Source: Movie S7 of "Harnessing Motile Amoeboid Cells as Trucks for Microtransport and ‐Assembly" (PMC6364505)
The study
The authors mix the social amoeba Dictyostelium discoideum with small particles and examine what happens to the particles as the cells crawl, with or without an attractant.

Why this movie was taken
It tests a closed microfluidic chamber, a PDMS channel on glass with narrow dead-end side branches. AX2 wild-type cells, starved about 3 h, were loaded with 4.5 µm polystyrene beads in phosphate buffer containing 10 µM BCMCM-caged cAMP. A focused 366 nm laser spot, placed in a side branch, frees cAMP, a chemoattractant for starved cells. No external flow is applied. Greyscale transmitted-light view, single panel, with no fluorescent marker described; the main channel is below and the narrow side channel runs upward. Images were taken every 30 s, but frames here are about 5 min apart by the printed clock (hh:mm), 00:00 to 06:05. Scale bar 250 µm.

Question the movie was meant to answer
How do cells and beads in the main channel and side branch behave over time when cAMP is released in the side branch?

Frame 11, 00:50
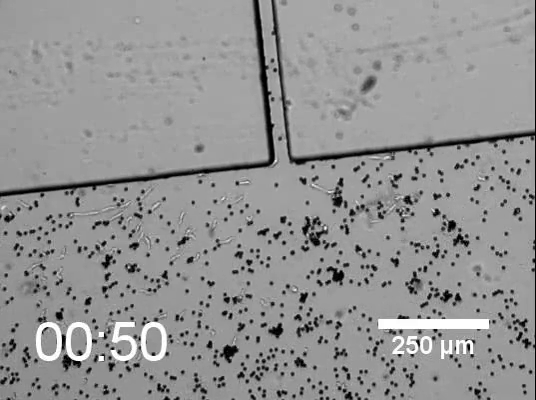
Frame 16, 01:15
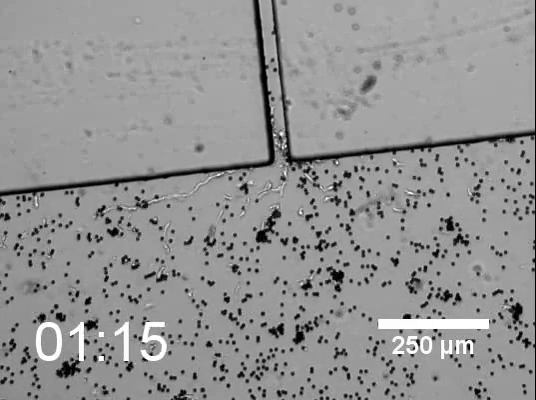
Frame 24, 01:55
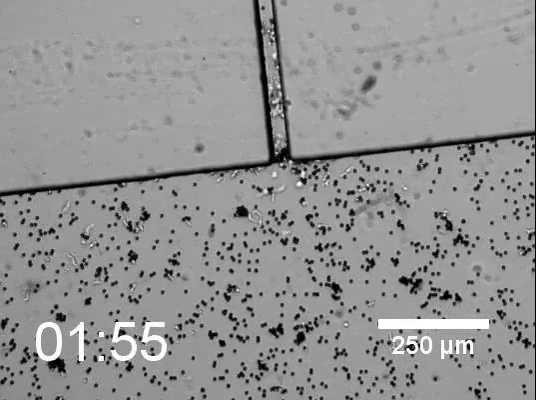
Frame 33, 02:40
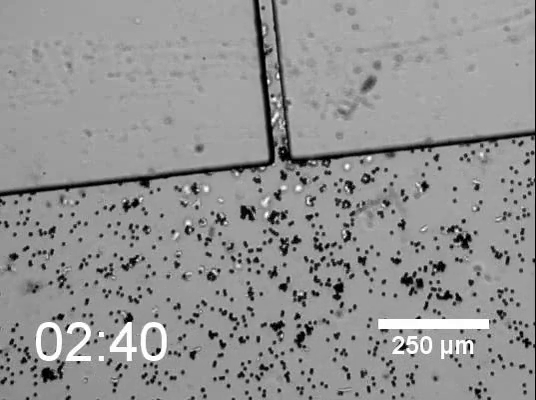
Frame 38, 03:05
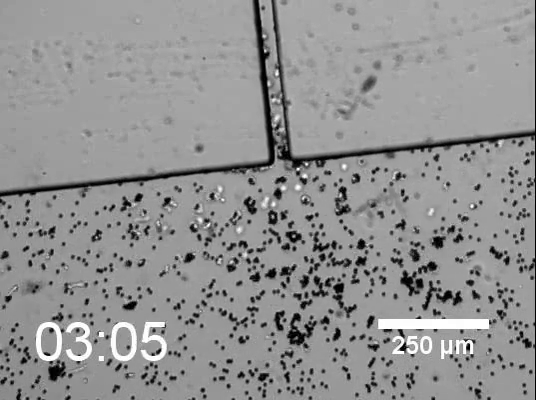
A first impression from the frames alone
Cells at the mouth switch abruptly from slender to bright and rounded, at about the time the climb in the branch stops. Seen: at 01:50 slender cells and short files still occupy the mouth. At 01:55 several are turning round and bright, and by 02:05 the area holds mostly compact bright cells. The highest visible group in the branch stops advancing over the same interval. Cells farther out can still be slender later. Known: a step rise in cAMP makes Dictyostelium cringe, but only briefly. Inference: the near coincidence inside and outside the branch suggests a shared local signal, such as saturating or flattened cAMP, uncaging by-products, stray 366 nm light or local oxygen loss in the dead end, rather than each cell being stopped by its own bead load.

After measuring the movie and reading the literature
Crawling amoebae halt together near the branch mouth
About two hours into one movie, amoebae inside a side channel and just outside its mouth stop moving within the same 10 to 15 minutes, and a handful of them sit compact and still for up to an hour and a half or more; why is not known.

What cannot be tested comes first. No laser record, laser-only or cage-only control, cAMP reporter, viability dye or 30 s frame is available, so the cause is unknown. The sister movie S8, with the same assay, does not repeat the event.

Starved amoebae stream into the branch from about 01:00. At 01:50 the cells at the mouth are slender. From 01:55 several turn bright and compact, and by 02:05 they keep their places. The observation is right. Movement within 30 px of the mouth falls from 32 to 6 % between frames 24 and 27. At frame 26 the after/before ratio is 0.29 there and 0.46 inside the branch, the largest fall of 55 windows in each. The leading group retreats slightly and then stays. Motion farther out also dips, to 0.56 of its prior level at 90-120 px at frame 24, so the halt is strongest near the mouth but not sharply bounded.

Individual cells are few. Six compact objects rest for at least 30 min at every threshold tried; four start at 120-130 min, two later, and none earlier. Three early ones last about 90 min or more. None of these three carries a visible bead, so bead load is a poor cause outside the branch. Inside, a plug of beads and cells may contribute.

Part of the brightness is optical: compact blobs are softer than slender cells, as expected if they round up or lie near the ceiling. Drift, focus and lamp are steady.

Two of the three early long-resting cells elongate or move off at frames 43-46; the third stays compact until about frame 51. So at least some were alive, but release is not simultaneous. Branch cells scarcely recover.

The shared-signal inference is therefore partly supported: the joint timing is seen, the signal is not. A saturated, flat or lost cAMP gradient is the favourite; light damage, a lull in arrivals and a plug remain open. A brief cringe cannot fill 80 min. Oxygen loss fits poorly, because hypoxic amoebae are elongated and move normally.

In S8 mouth movement also falls, but because the mouth empties; no resting compact cell was found, in a narrow view.

The paper reports only transport into the branch. All its figures and the supplementary sketches were viewed; only Fig. 2D,E shows this assay, from S8 (text 16, 19, 20, 28). Searches found no matching report, within open titles and abstracts. The printed bar may overstate lengths twofold. This is one real event with an undetermined cause.

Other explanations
1. Stray 366 nm light or uncaging by-products. For: branch cells hardly move again. Against: D and E at the mouth move again; S8 cells reach the laser spot. About 18 %; untested.
2. Bead and cell plug stops the branch, with a separate pause outside. For: dark clump at the branch base from f24. Against: B, D and E outside are in open space without visible beads. About 15 % for the branch, under 5 % outside.
3. Cells lift or move to the ceiling and look bright. For: softer blobs; blurred bright elongated cells already at f22-23. Against: movement also falls; focus steady. A contributor; about 10 % as a full account.
4. A lull between arriving groups. For: few cells; S8 mouth motion also falls from 43 to 1 % as it empties; farther rings dip at f24. Against: here the resting cells are still in place. About 10 %.
5. Oxygen loss. Against: PDMS is permeable and hypoxic cells are elongated at normal speed (PMC8378850). About 4 %.
6. Handling or flow. Against: no registration jump. About 5 %.

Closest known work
Nearest opened: PMC8378850 (passages). Same: Dictyostelium under confinement responding to a local change it may create. Differs: cells there are elongated with normal speed, and the cue is oxygen. PMC6364505 (source, opened): same movie, transport only. PMC9611482 (passages opened): review giving a chemotactic cAMP range of about 1e-10 to 1e-6 M, best near 1e-7 M; no halt in the passages read. Abstract only: PMC1368985 (cycloheximide makes amoebae round and stop; drug cause), PMC7849737 (migration in narrow channels). The transient cringe and weak chemotaxis in saturating cAMP are established knowledge. What is left as new: only the observation of a joint halt in and just outside an uncaging branch with rest lasting up to 90 min or more in a few cells; the mechanism is not new evidence.

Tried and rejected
First blob count: mouth misplaced and threshold too strict; discarded. Early persistence near 0.9 is wall halo. An outward rounding front: start time against distance Spearman 0.21, p=0.52, n=12; not established, although blob counts at 50-100 px rise from 1.3 to 4.7 by f36-38. A simultaneous release of all cells: track ends are spread from about 155 to 250 min or later; rejected. "No change beyond 90 px": too strong, weakened after a check. Object A at the wall is unreliable and not counted. The S8 tracker found 0 stationary compact objects at three thresholds, but its view of the main channel is a thin strip with few bright blobs (0.8-2.3 per frame), and the only positive control for the code is the main movie. S8 branch activity also falls from 34.8 to 13.1 at 140-155 min as cells reach the laser, then stays partly active; printed output ended at 280 min. S6 was too crowded to score. Searches gave no match.

